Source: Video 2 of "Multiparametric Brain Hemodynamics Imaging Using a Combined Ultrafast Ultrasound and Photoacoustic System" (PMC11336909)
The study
The authors build a compact head-mountable device combining ultrafast ultrasound and photoacoustic imaging, and use it through a cranial window in isoflurane-anaesthetised adult Sprague Dawley rats to map cerebral blood volume, blood flow and oxygen saturation.

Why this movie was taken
It follows blood flow in one coronal section (around Bregma -5.8) during an 8-min protocol: 2 min baseline, 3 min breathing 5% CO2 in oxygen (hypercapnia), 3 min after. No contrast agent is needed; velocity is computed from ultrasound signals of moving blood. Left panel: both directions combined; middle: descending (downward) flow; right: ascending (upward) flow. Pink/red is descending (negative values), blue is ascending (positive); colour bars show vertical velocity, -20 to 20 mm/s, and only the vertical component is measured. In the cortex, at the top, the authors take descending vessels as arterioles and ascending ones as venules. Titles give frame number and CO2 status. About 3.3 s per frame; axes have no stated unit and there is no scale bar.

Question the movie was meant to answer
Does vertical blood flow change when CO2 is given and withdrawn, where, and does it differ between descending and ascending vessels?

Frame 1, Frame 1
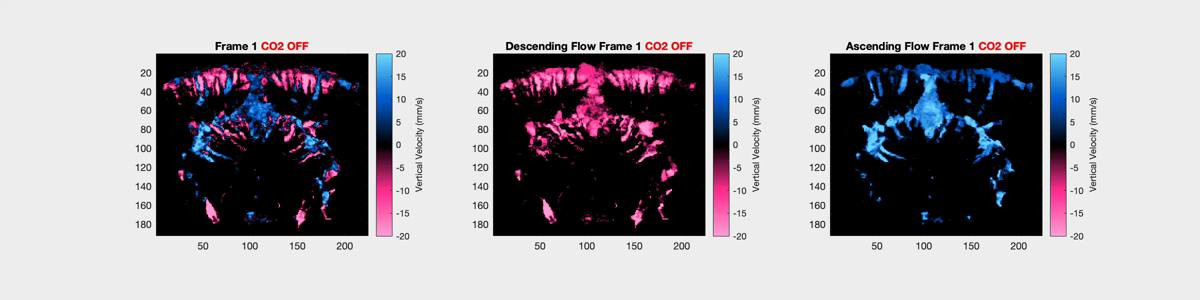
The rat brain is at rest here, its arteries and veins carrying a steady supply before any CO2 challenge. In the cortex, pial arteries send arterioles down into the tissue, capillaries exchange gas, and venules carry blood back up to surface veins. The frame shows this as rows of near-vertical vessels under the brain surface: many descending, presumed arterioles, and fewer distinct ascending, presumed venules. Most cortical descending flow looks faster than the ascending flow, as also measured in rats by Doppler ultrasound [PMC9039668]. The fastest ascending blood runs in a large midline trunk, probably a vein draining toward the dorsal sinuses, and in paired deeper vessels curving around the midbrain. Those could be veins or arteries: in people a collicular artery leaves the posterior cerebral artery to supply the midbrain [PMC11339114], and below the cortex direction alone does not separate the two. Both directions register along the midline, so neighbouring vessels likely overlap within the slice. The dark core is not bloodless; capillary and horizontal flow largely escape this measurement.

The experiment probes vascular reactivity. From other work, CO2 acidifies the arteriole wall and its surroundings before the arteriole dilates [PMC11369082], and potassium channels carry much of the relaxation, at least in newborn pigs [PMC4246596]; resistance falls and flow rises. Isoflurane also dilates vessels [PMC12591574], so this baseline may already be raised, leaving less reserve. Some deep vessels already sit near the top of the velocity scale, where further acceleration could be hidden.

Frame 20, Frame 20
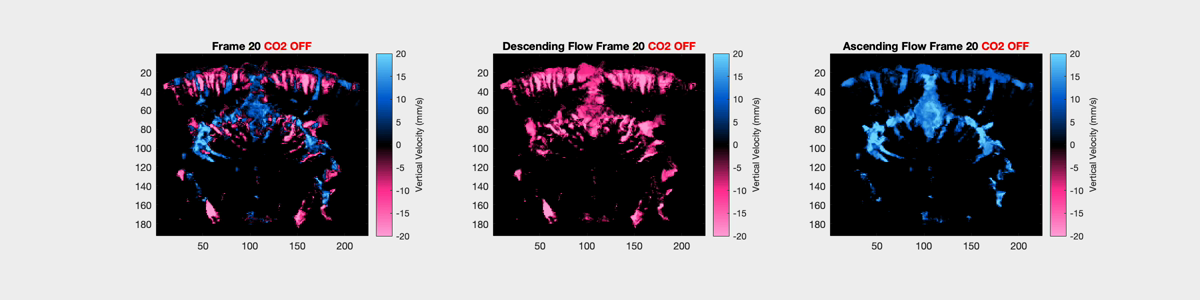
Over about a minute of further baseline, the brain holds its blood flow steady. The cortical arterioles keep the same positions and roughly the same descending speeds, the presumed venules stay slower, and the ascending midline trunk and the vessels around the midbrain keep their course and velocity. Such constancy suggests that arterial pressure, blood CO2 and arteriolar tone are not drifting much under the anaesthetic, although none of these is measured here.

The small differences come and go: weak descending signals in the midline plexus and at the ends of fine vessels vary from one frame to the next without a trend. Slow rhythmic vasomotion could contribute, but a few blood cells crossing a thin vessel, or noise near the detection limit, would look similar. This flicker sets the yardstick: a CO2 response should be sustained, shared by many vessels and larger than these fluctuations.

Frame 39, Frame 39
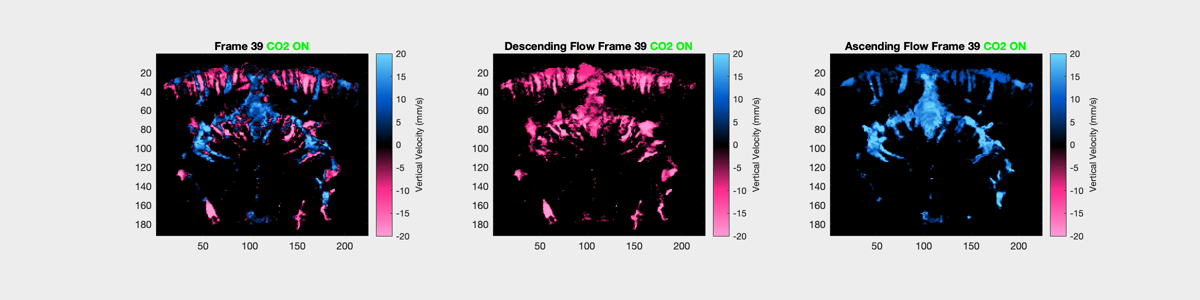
The brain is still at its resting flow, although CO2 has just been switched on, at most about 10 s ago by the stated frame interval. The cortical arterioles, the slower presumed venules, the ascending midline trunk and the vessels around the midbrain keep their courses and roughly their speeds. Small changes in the midline and midbrain vessels are no larger than the baseline flicker, so I would not call them a response.

A delay is expected: CO2 must fill the breathing line and lungs, travel in arterial blood and diffuse into the vessel wall before smooth muscle relaxes. In other rodent work, flow typically climbs over tens of seconds. Early dilation could also be missed here, because a wider arteriole can carry more blood with little change in velocity. The steady two-minute baseline makes a later, sustained rise easier to attribute to CO2.

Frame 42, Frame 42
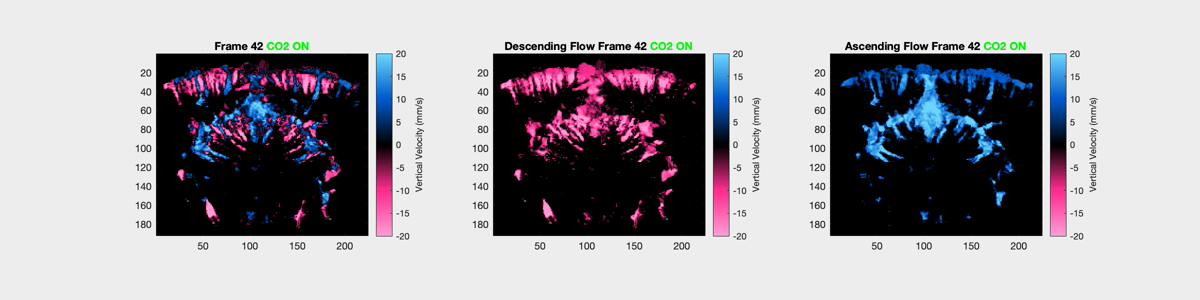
The brain begins to respond about 10 to 17 s after CO2 starts, first in the dorsal midbrain. Over three successive frames the fine vessels running obliquely down into it become longer, more continuous and faster; their flow signal (speed summed over area) ends nearly half above rest, more on one side than the other. The ascending vessels between them fill too, by about a third. By the last frame the cortical arterioles and the presumed cortical venules have each gained roughly a fifth, and the ascending midline trunk starts to speed up. The change is shared and progressive, unlike the baseline flicker, but it still has to persist.

The timing fits CO2 reaching the arteriolar walls, relaxing their smooth muscle and lowering resistance. In mice given a short, strong CO2 pulse, arterioles dilate after about 6 s [PMC11369082]. Supply and drainage rise nearly together, as expected if blood needs only seconds to cross the capillary bed. The oblique descending vessels are probably penetrating arterioles, although direction is a weaker guide there than in cortex.

A faint, slow signal beside the midline at the surface also strengthens, but it comes and goes at rest as well.

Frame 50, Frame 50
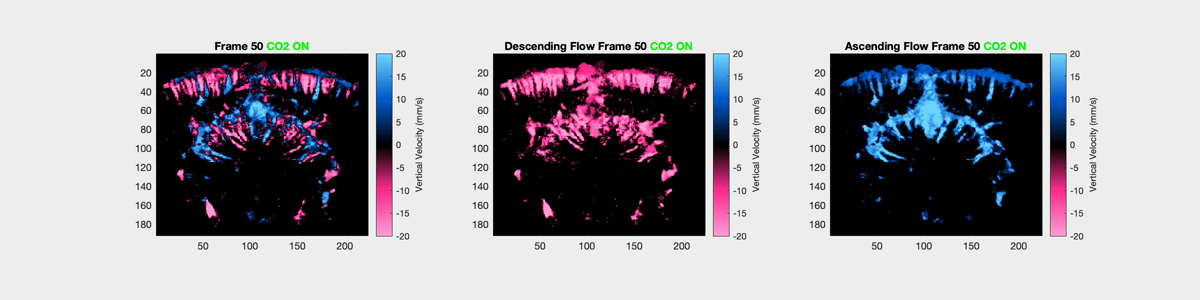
The brain now raises both supply and drainage, about 20 to 45 s into CO2. The dorsal midbrain leads: its oblique descending vessels hold the early build-up, 40 to 75% above rest in flow signal, and the ascending vessels beside them gain 30 to 50%. In the cortex the arterioles rise unevenly, with a dip just before the end, and by the last frame several neighbours merge into a broad fast band. The presumed venules gain more, relative to their slow start, than the arterioles do, and more steadily. The ascending midline trunk speeds up from about 14 to above 16 mm/s.

Arteriolar relaxation explains this well: lower resistance lets more blood through each capillary bed, and the venules and deep veins must carry it away. Widening of arterioles would hold down their gain in speed, while the less muscular venules, receiving more blood, mostly have to run faster; vessel width is not measured here.

The descending vessels near the brain base go the other way and look shorter than at rest, steadily over these frames. Less flow is one reading, but blood moving faster than can be measured, or a weaker returning signal, would look the same.

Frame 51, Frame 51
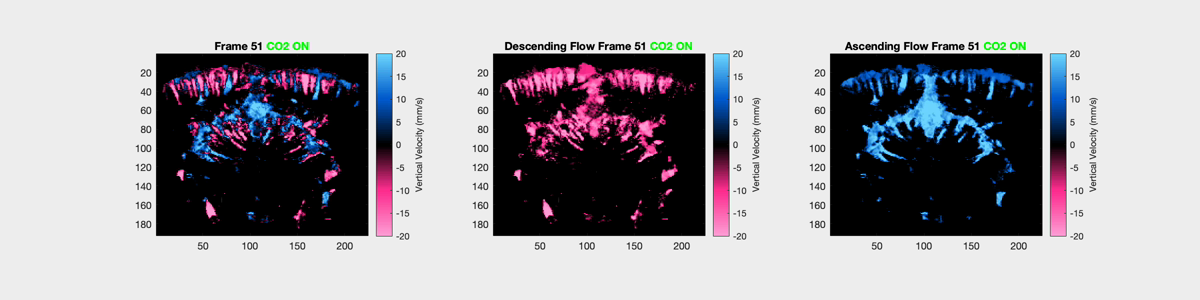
The brain's flow signal drops within one frame, about 3 s, while CO2 is still on. The broad fast band of cortical arterioles separates again into individual vessels, the slower layer along the brain surface thins, and the fine dorsal midbrain vessels become more broken. The presumed venules dip too, though less, and stay about 40% above rest; the midline trunk hardly slows. What falls away is therefore part of the gain, not all of it.

Arteriolar muscle is unlikely to have relaxed and re-tightened this quickly across cortex and midbrain together. A brief fall in arterial pressure or a breath during the measurement could do it. Slight tissue movement could also change how much slow flow is separated from tissue: the faint signal beside the midline at the surface vanishes at the same moment. CO2 usually deepens breathing, though breathing is not measured here.

The broad merging of arterioles is thus partly transient. The steadier rise in the venules, midbrain and trunk is the better sign of a dilation still building underneath.

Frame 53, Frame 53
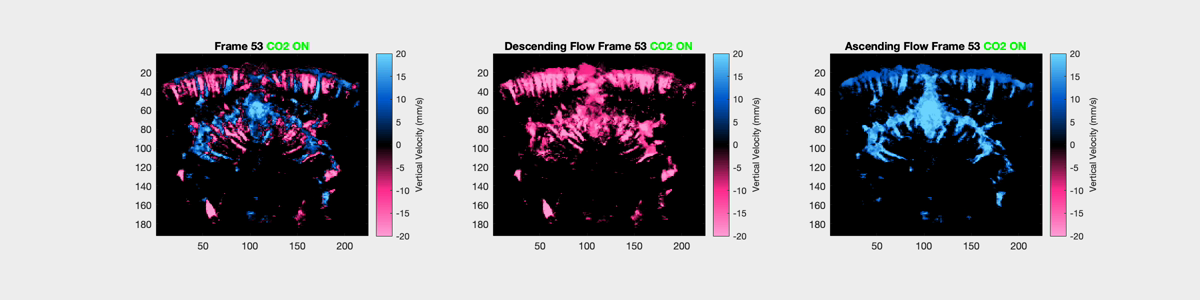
The brain regains its fullness about 50 s into CO2, after a dip of only two frames. Cortical arterioles on both sides again carry fast blood in broad, partly merged bands, the slower layer along the brain surface thickens, and the fine dorsal midbrain vessels become more continuous. The presumed venules recover just as strongly, from about 40 to 75% above rest, and the midline trunk is a little faster again. Nearly all of this comes in the last 3 s or so; just before it, the vessels were still thin and broken.

Recurrence on both sides and in both directions makes a CO2 effect more plausible, as brief swings on top of a dilation. Such a synchronous jump is too abrupt for arteriolar relaxation alone. A pressure or breathing effect, or slight tissue movement, could supply the swings, and movement could also thicken the surface layer. Because arterioles and venules jump in the same frame, local control of single arterioles is a less likely cause.

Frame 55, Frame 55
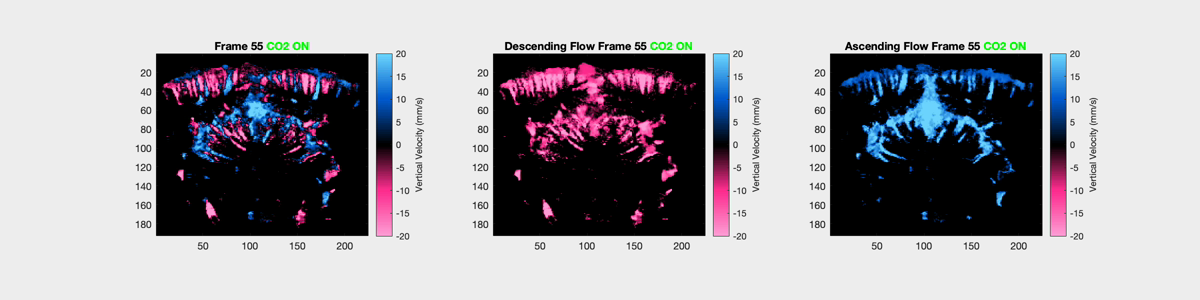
The cortical arterioles hold their regained fullness for one more frame, about a minute into CO2, then ease. Fast blood still fills broad, partly merged descending vessels on both sides at first; by the end, dark gaps reopen between some neighbours, but the arterioles stay fast. The fine dorsal midbrain vessels thin at the same time and more deeply, and the presumed venules ease alongside, though they remain more than half above rest. The ascending midline trunk keeps its raised speed.

This easing fits a dilation with swings on top, because relaxed arteriolar muscle should keep resistance low between swings: even at this low point every part of the response stays above rest. Pressure, breathing or slight tissue movement could still set the apparent fullness from frame to frame. The trunk gathers blood from many regions, which may be why it shows the steady part of the response with little of the swing.

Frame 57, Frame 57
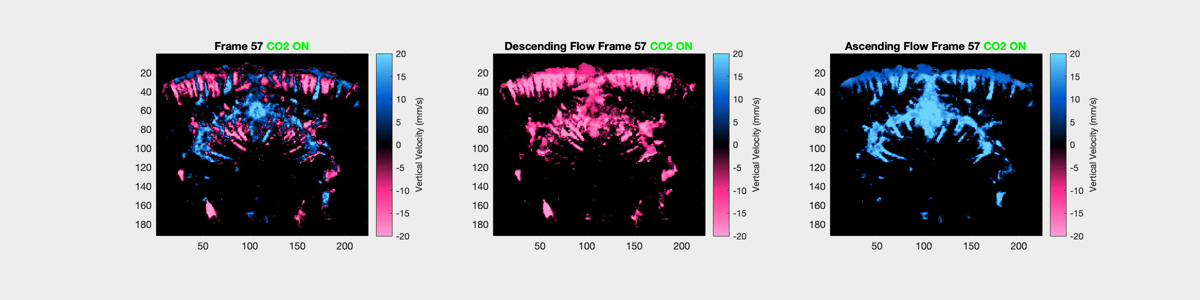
The brain fills out again about 65 s into CO2, more completely than before and on both sides. The cortical arterioles first hold, then within the last 3 s or so fast blood occupies broad, nearly merged descending bands. The outflow side shares in it fully: the presumed venules and the ascending surface layer jump in the same frame to about twice their resting flow signal, though they stay slower than the arterioles. The midline plexus and the fine dorsal midbrain vessels also become more continuous.

This is the third such surge, roughly 10 to 13 s after the last. Each surge starts from flow above rest, which supports raised flow through relaxed arterioles, with swings on top. The spacing resembles vasomotion, near 0.1 Hz in mice [PMC11369082], but three peaks are few, and breathing sampled every 3.3 s could produce a similar slow beat. Tissue movement could also broaden both directions together. The descending surface layer ends along a straight line that ignores the brain's curve, so its slower speed may partly reflect processing.

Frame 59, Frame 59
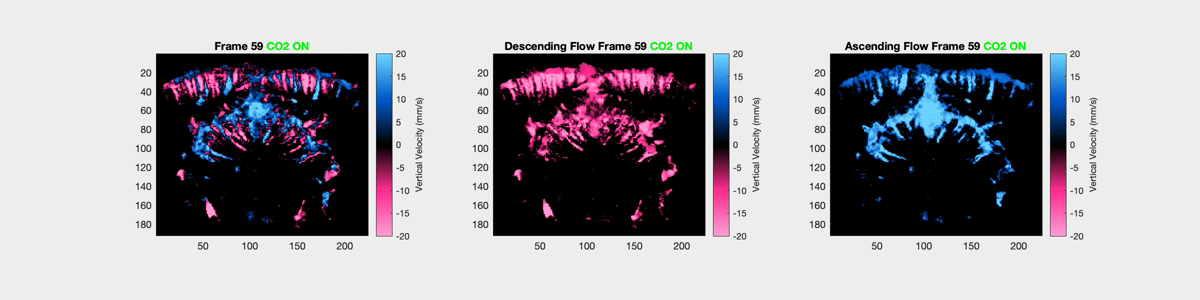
The brain holds the third surge for one more frame, then eases within about 3 s, roughly 70 s into CO2. In the cortex the broad, nearly merged bands of fast descending blood persist on both sides, then dark gaps reopen, most clearly on one side, and the slower surface layer thins. The presumed venules fall by a larger amount, from about twice to two thirds above resting flow signal, and the oblique dorsal midbrain vessels lose nearly half of their gain in the same frame. The vessels that separate out still carry fast blood, so the swing seems to change how much flow is detected more than the speed in the main vessels.

Because arterioles, venules and midbrain move together, the swing looks shared by the whole section. A change in arterial pressure, a breath, or slight movement during the measurement fits better than tone changing in cortical arterioles alone. The vessels themselves do not shift position between frames, so any movement must be small or brief.

The ascending trunk slows only slightly and stays near the scale's limit.

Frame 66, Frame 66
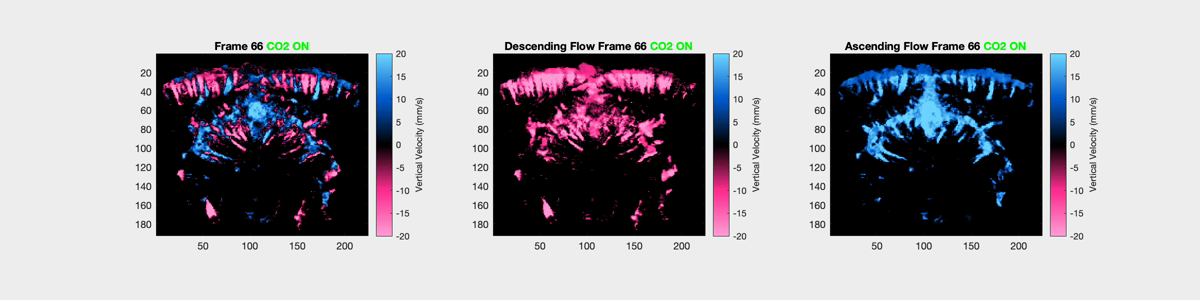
The brain refills over about 20 s and, by roughly 95 s into CO2, cortical arterioles carry fast descending blood in broad, nearly merged bands on both sides. They first thin for one more frame, recover partly at once, hold at a middle level for several frames, and gain most in the last two. The presumed venules follow the same course and end at about twice their resting flow signal. The oblique midbrain vessels sag and then refill in the last two frames, to about half above rest.

The cortex only returns to the level of the third surge, so this is another swing more than a new step. The firmer evidence for dilation is the floor: after the first frame, venules stay at least 60% above rest and the midline trunk stays fast, with much of it near the scale's limit. Relaxed arterioles would keep resistance low in just this way.

The roughly 10 to 13 s rhythm I raised earlier is not clearly kept, which weakens regular vasomotion as the source of the swings. The descending vessels near the base remain shorter than at rest.

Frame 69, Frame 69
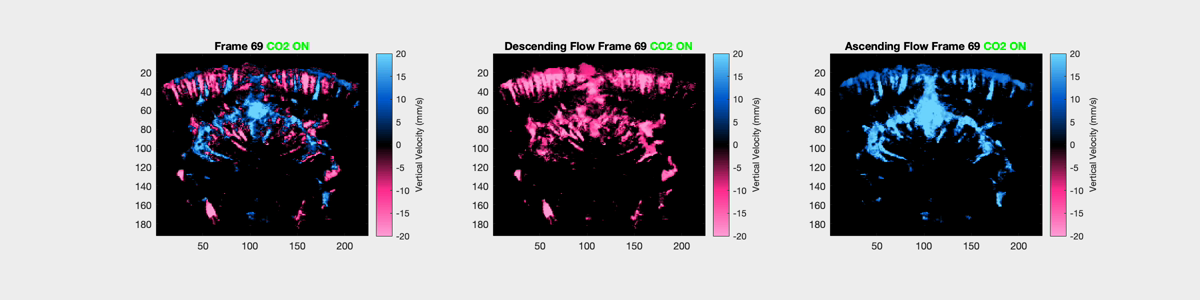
The brain peaks and then eases again, roughly 105 s into CO2. One frame after the last note, cortical arterioles carry fast descending blood in almost continuous bands on both sides, and the presumed venules reach more than twice their resting flow signal. Over the next 7 s or so dark gaps reopen, more on the side that thinned in earlier swings, while the main arterioles stay fast.

The dorsal midbrain follows: its descending signal is fullest at the cortical peak and roughly halves its gain as the cortex eases. Its vessels look more tangled at the peak and more distinct afterwards, because weaker signal between them comes and goes. With cortex, midbrain, arterioles and venules falling together, a shared cause such as arterial pressure, breathing or slight movement is more likely than separate changes in local tone. Matching outflow within one frame also points to a detection or pressure effect on top of the dilation.

Even at the low point, venules remain about two thirds above rest and the midline trunk stays fast, so the dilation itself has not visibly lapsed.

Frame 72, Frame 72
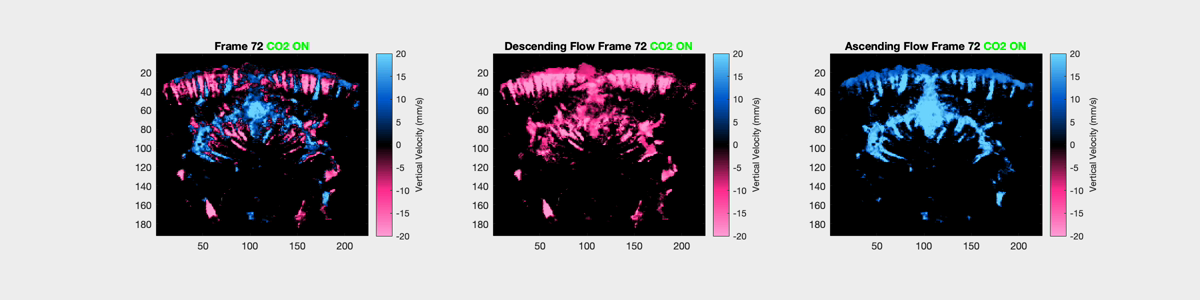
The brain refills by about 115 s into CO2, and cortical arterioles again carry fast descending blood in nearly continuous bands on both sides. They rise slightly, slip back for a frame, then gain most in the last 3 s or so. The presumed venules hold steady about 70% above rest and then return to twice their resting flow signal in that same last frame. The fine oblique midbrain vessels are most broken just before it and become longer and more continuous with it.

Refilling after each easing, while CO2 stays on, fits arterioles that remain dilated, with swings on top. The swings again involve cortex and midbrain, arterioles and venules at once, so pressure, breathing or slight movement of the whole brain remains the likelier source.

The ascending midline trunk runs at its raised speed throughout. The descending vessels near the base stay shorter than at rest and do not swing with the rest, but their speed is near the scale's limit, so they cannot settle the cause.

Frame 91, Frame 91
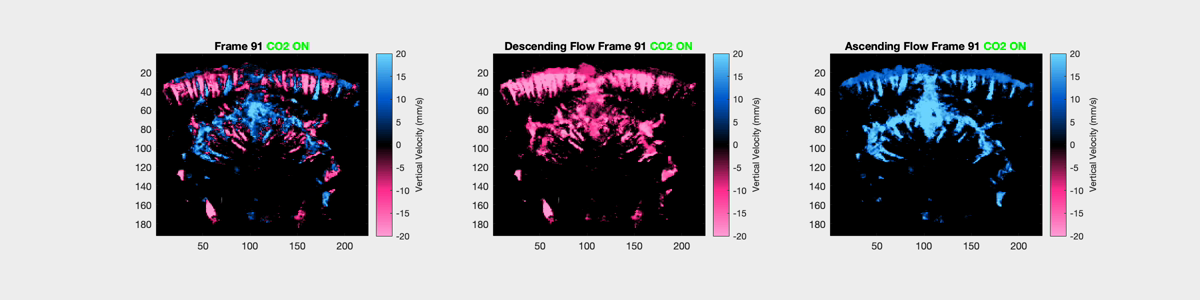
The brain settles into its fullest flow so far, from about 2 min to almost 3 min into CO2. Cortical arterioles ease briefly early on, peak about midway, and for the last 30 s or so keep broad, partly merged descending bands on both sides, about 55% above rest in flow signal. The presumed venules hold nearly twice their resting signal, and those detected throughout run about half as fast again as at rest. Continued CO2 probably keeps arteriolar muscle relaxed and resistance low, and the larger outflow is now plain.

The midline trunk carries this drainage at about 17.5 mm/s, against 14 at rest, with more than half of it near the scale's limit. A small gap opens in its fast core near the end, perhaps where blood passes the measurable range, so the true gain may be larger.

The midbrain's ascending vessels hold about half above rest, while its descending vessels slip slowly from their early peak, more on one side, yet stay above rest overall. Blood running too fast to be measured cleanly could contribute. The descending vessels near the base remain short. A slow shift in pressure could also hold flow up; whether it falls after CO2 stops is the stronger test.

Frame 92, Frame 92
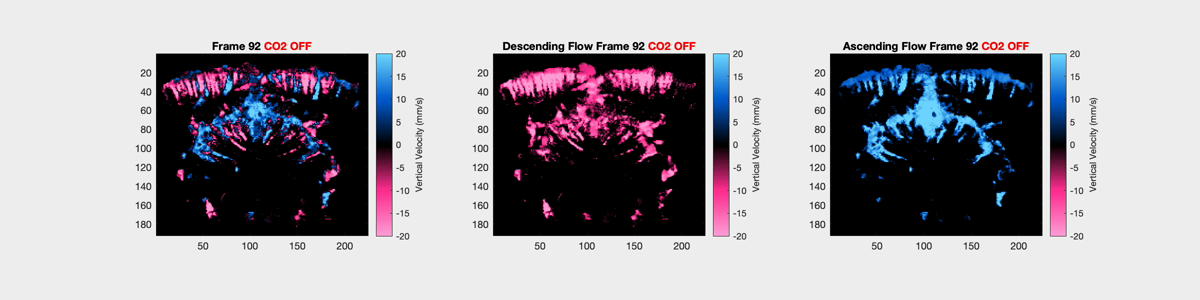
The brain is still in its CO2-raised state: the gas has been switched off within the last 3 s or so, and most cortical arterioles keep their fast, broad descending bands. On one side they are nearly as full as before; on the other, gaps open near the midline and at the lateral edge. The presumed venules ease too, from about twice to 80% above resting flow signal. Easing of this size occurred repeatedly while CO2 was on, so it can't yet be called recovery.

Persistence is expected. CO2 already in the lungs, blood and brain tissue must be washed out before the fluid around the arterioles becomes less acid and their smooth muscle regains tone, which probably takes tens of seconds.

In the midbrain, the fine oblique vessels stay full on one side and break up on the opposite side. The large descending vessel near the base is at its shortest so far, but a single frame could be flicker. The midline trunk keeps its raised speed. A sustained fall over the coming frames would be the real sign of reversal.

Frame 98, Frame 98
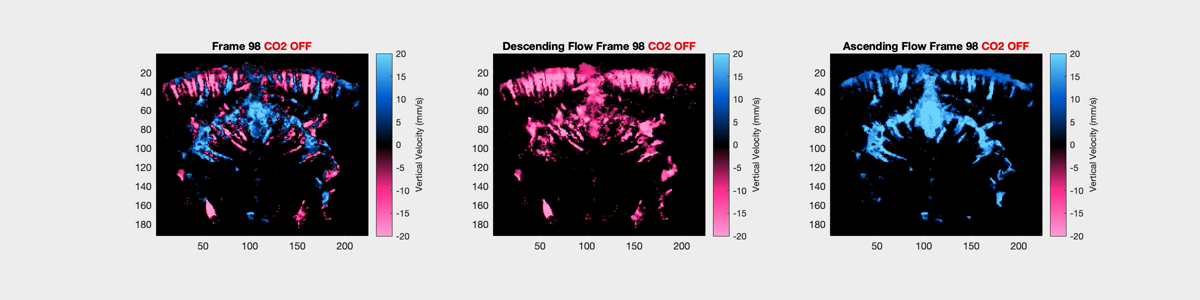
The brain starts to come down from its CO2 state within about 20 s of the gas stopping, gently in the cortex and more clearly below it. Cortical arterioles on both sides still look broad and fast and waver from frame to frame, but their flow signal averages slightly below the level held late in CO2. The presumed venules sit lower in every frame, at about 70 to 90% above rest instead of near double. The oblique descending midbrain vessels lose more, about half of their remaining gain, and on one side are back near rest. The midline trunk has not slowed yet.

Washout explains a gradual start: as CO2 leaves blood and tissue, arteriolar muscle begins to regain tone. Only seven frames show it, and swings of similar size occurred before, so continuation is needed.

An ascending vessel along one lower flank, which had thinned during CO2, returns to nearly its resting extent. It changes in the opposite sense to the cortex, as do the descending vessels near the base. Faster blood escaping measurement during CO2, or a weaker deep signal then, could explain this as well as redistributed flow.

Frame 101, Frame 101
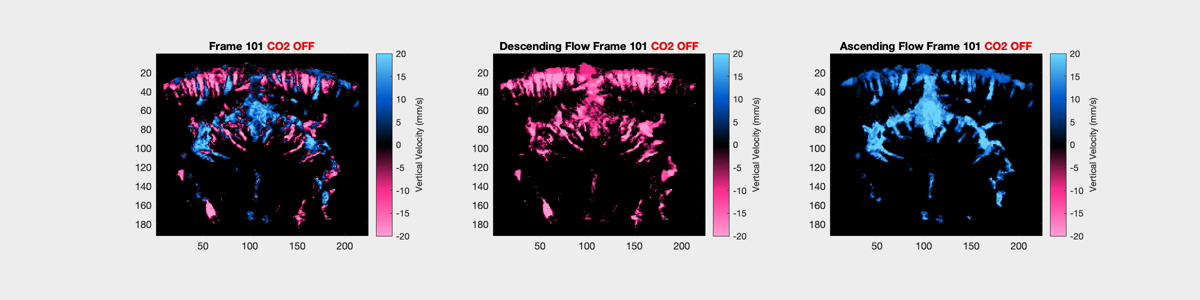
The brain's return toward rest continues about 30 s after the gas stopped, with a swing on top. Cortical arterioles thin for one frame, refill within about 3 s, then ease again, ending about a third above rest in flow signal compared with well over half late in CO2. The presumed venules follow the same course and end about 50% above rest, half of their peak gain. Ascending midbrain vessels fall steadily over these frames, and the midline trunk begins to slow. One-frame jumps are too quick for arteriolar muscle, but the lower average fits tone returning as CO2 washes out.

The fine oblique midbrain vessels carry less signal overall than during CO2, yet look longer and more distinct, because the weaker signal between them has cleared.

Deep on the midline, a thin vertical signal builds up in both directions, well above the faint fragments seen there at rest and lost during CO2. Paramedian arteries enter this region from the brain base, so ascending flow here could be arterial, the reverse of cortex. Overlapping neighbours or weak, ambiguous Doppler signal could explain why both directions appear together.

